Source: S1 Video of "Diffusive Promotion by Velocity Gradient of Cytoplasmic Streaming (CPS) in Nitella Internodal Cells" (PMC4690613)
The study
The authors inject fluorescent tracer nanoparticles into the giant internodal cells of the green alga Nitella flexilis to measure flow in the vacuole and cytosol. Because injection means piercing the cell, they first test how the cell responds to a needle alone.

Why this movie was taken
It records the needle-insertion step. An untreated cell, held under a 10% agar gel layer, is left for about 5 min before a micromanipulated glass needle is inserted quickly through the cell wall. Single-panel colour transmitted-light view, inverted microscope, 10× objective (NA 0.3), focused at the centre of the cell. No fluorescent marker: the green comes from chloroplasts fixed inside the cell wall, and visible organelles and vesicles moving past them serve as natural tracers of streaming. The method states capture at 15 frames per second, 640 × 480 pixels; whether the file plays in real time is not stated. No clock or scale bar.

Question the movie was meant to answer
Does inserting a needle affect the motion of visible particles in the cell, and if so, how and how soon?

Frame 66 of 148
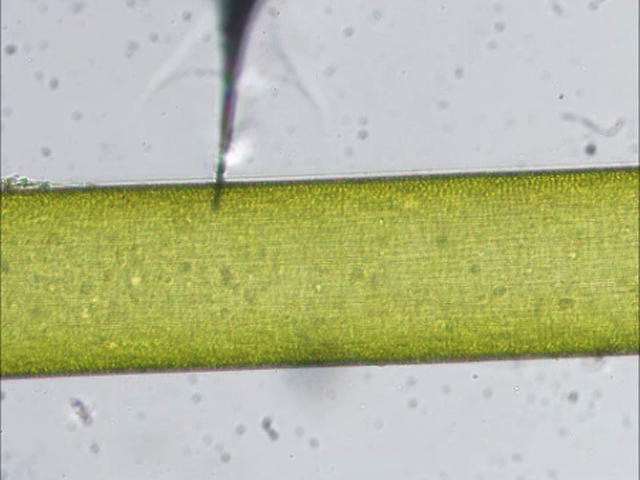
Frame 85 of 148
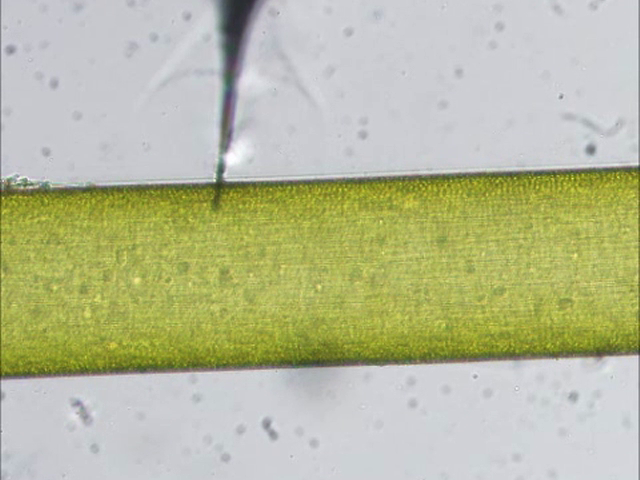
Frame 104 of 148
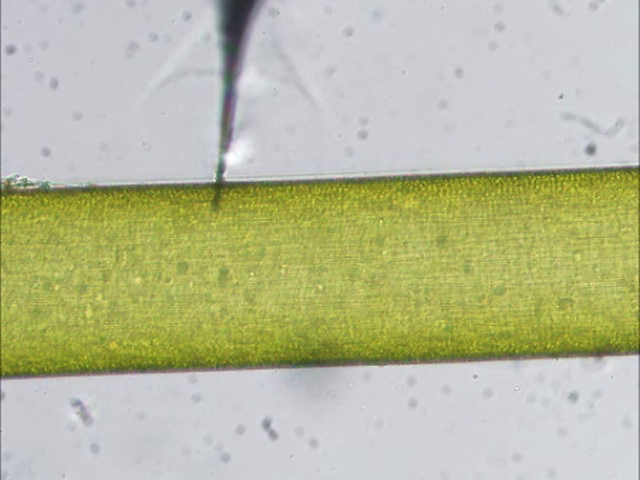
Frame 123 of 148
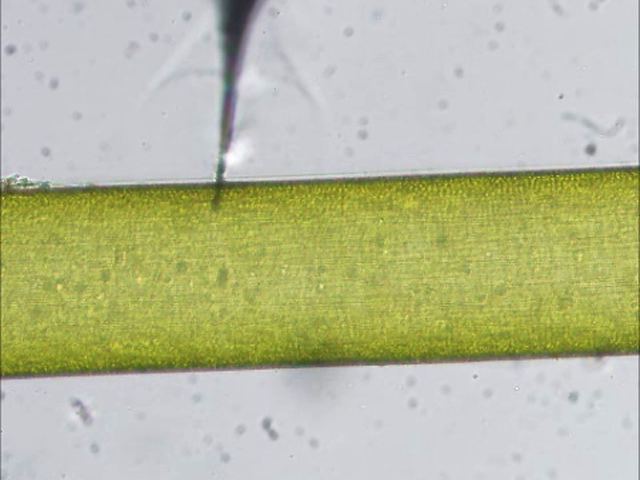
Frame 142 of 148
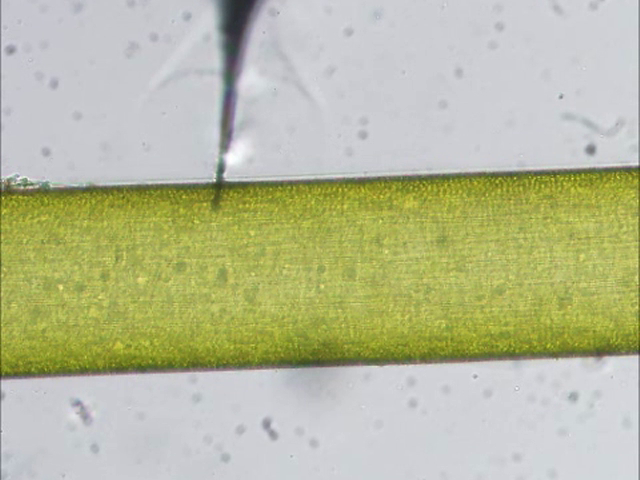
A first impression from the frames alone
The arrest settles at a low, steady, two-way creep instead of zero. Seen: after the stop, bodies of both streams keep edging in their original opposite directions. The notes give a median of about 0.6% of cell width per 19 frames, little changed from frame 66 to 142, while chloroplasts stay fixed. Established: sap has no motor of its own and loses momentum quickly at this scale, so opposed motion needs continued drive at the boundary. Inference: a small share of myosin stays active, or all of it runs slowly. A flat plateau is notable because a passing calcium transient would be expected to give a changing rate. It may mean calcium is still saturating, or that a slow reactivation step holds the motors down.

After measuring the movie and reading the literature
Pricked algal cell keeps creeping after streaming stops
In one giant algal cell, a needle prick stops the fast streaming but most tracked bodies still creep in their original directions at roughly a tenth of normal speed or less, a creep the authors mention themselves.

Untested first: no calcium, voltage or motor record exists here, and the movies end long before recovery, so the cause of the creep cannot be decided. The 'steady' claim came out unproven.

Characean internodes drive their sap from the wall: endoplasm slides along fixed actin cables and drags the vacuole, giving two opposed streams. A prick is thought to trigger excitation and a calcium rise that stops the motors. In this one cell the stop is incomplete. Of 38 bodies followed through the prick in S1, 31 keep edging in their original direction from frame 67 to 148, at a median 0.063 px/frame against 0.56 before. Rim chloroplasts and gel specks stay near zero, and synthetic blobs moving at 0.03-0.10 px/frame are read correctly. The first reader's 0.6% of cell width per 19 frames is reproduced.

The two streams are not alike. All 13 rightward bodies creep, at 11.5% of their former speed; leftward bodies manage 5.7%, and 7 of 25 move backward. Creep does rise with former speed in the whole set (Spearman 0.54), but this is not a simple scaled-down copy of normal flow.

Nor is a plateau established. Halves of the window agree (p=0.94), yet the confidence interval on rate change spans full decay, and the rate just before the window is higher. A slow second exponential fits slightly better than a constant rate. In S2, after withdrawal, creep recurs in the leftward stream but falls from 0.133 to 0.048 px/frame, and its two rightward tracks are unreliable. At 15 frames per second S1 covers only about 5.5 s of creep, against a recovery of about 117 s. Nothing follows about calcium saturation.

The source paper already notes that streaming 'still had a creeping motion for about 1 min' and blames non-Newtonian fluid, while Results and Fig 3 say and draw zero. Fig 2, Table 1, S1 Fig and S1 Text give no residual rate. The nearest other paper opened, Beilby's review, describes complete freezing with slow restart and calcium control of myosin.

I favour residual wall drive (about 0.5) over viscoelastic relaxation (about 0.35), narrowly, because kept direction and scaling suit both. What is new is a number and a direction for one cell. A full two-minute recording would help: relaxation should fade before recovery starts, while residual drive need not.

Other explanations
1. Non-Newtonian (viscoelastic) relaxation once drive stops, the authors' reading. For: direction kept, falling rate in S2, f57-66 faster than f67-148 in S1, better two-exponential fit. Scaling with prior speed fits this too. Against: no decline detected between halves of S1, though the test is weak. Probability about 0.35. Not separable from residual drive with these data.
2. Leak or axial flow towards the wound as the sole cause. Against: left- and right-movers coexist at similar positions. But a small rightward net flow added to either account could explain the unequal streams and the backward left bodies; not tested. Sole cause under 0.05.
3. Stage drift or cell shift. Against: rim, gel and field controls. Under 0.02.
4. Tracking bias or compression. Against: injected motion is recovered and the re-registered reference agrees. Some individual backward tracks may be locking on texture. Under 0.03 for the creep as a whole.

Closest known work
PMC4690613 (opened, the source): same creep stated in words; differs in giving no rate or direction, drawing zero in Fig 3, and explaining it by fluid rheology. PMC4958633 (passages opened, Beilby 2016 review): calcium peak 43 uM in Nitella at excitation, streaming appears to freeze completely and restarts slowly after minutes, myosin phosphorylation control; does not describe creep in the passages read. Not accessible: Tazawa 1968, Hayashi 1980 and Shimmen 1996; PMC4590642 failed to open. Left as new: only the measured rate and its two-way direction in one cell.

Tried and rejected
Loose first tracking let some tracks hop onto fixed texture; replaced by stricter tracks and controls. Strict S2 criteria left 4 tracks, so S2 tracks were started after withdrawal. My earlier statements that the creep shows no fall and that jolts leave no step were too strong: a check shows a faster rate just before the window, a very wide interval on rate change and a slight excess in jolt frames. A gradient with distance from the needle was only judged by eye from a check and is not claimed. Searches on residual flow after arrest and on calcium timing found no closer paper.

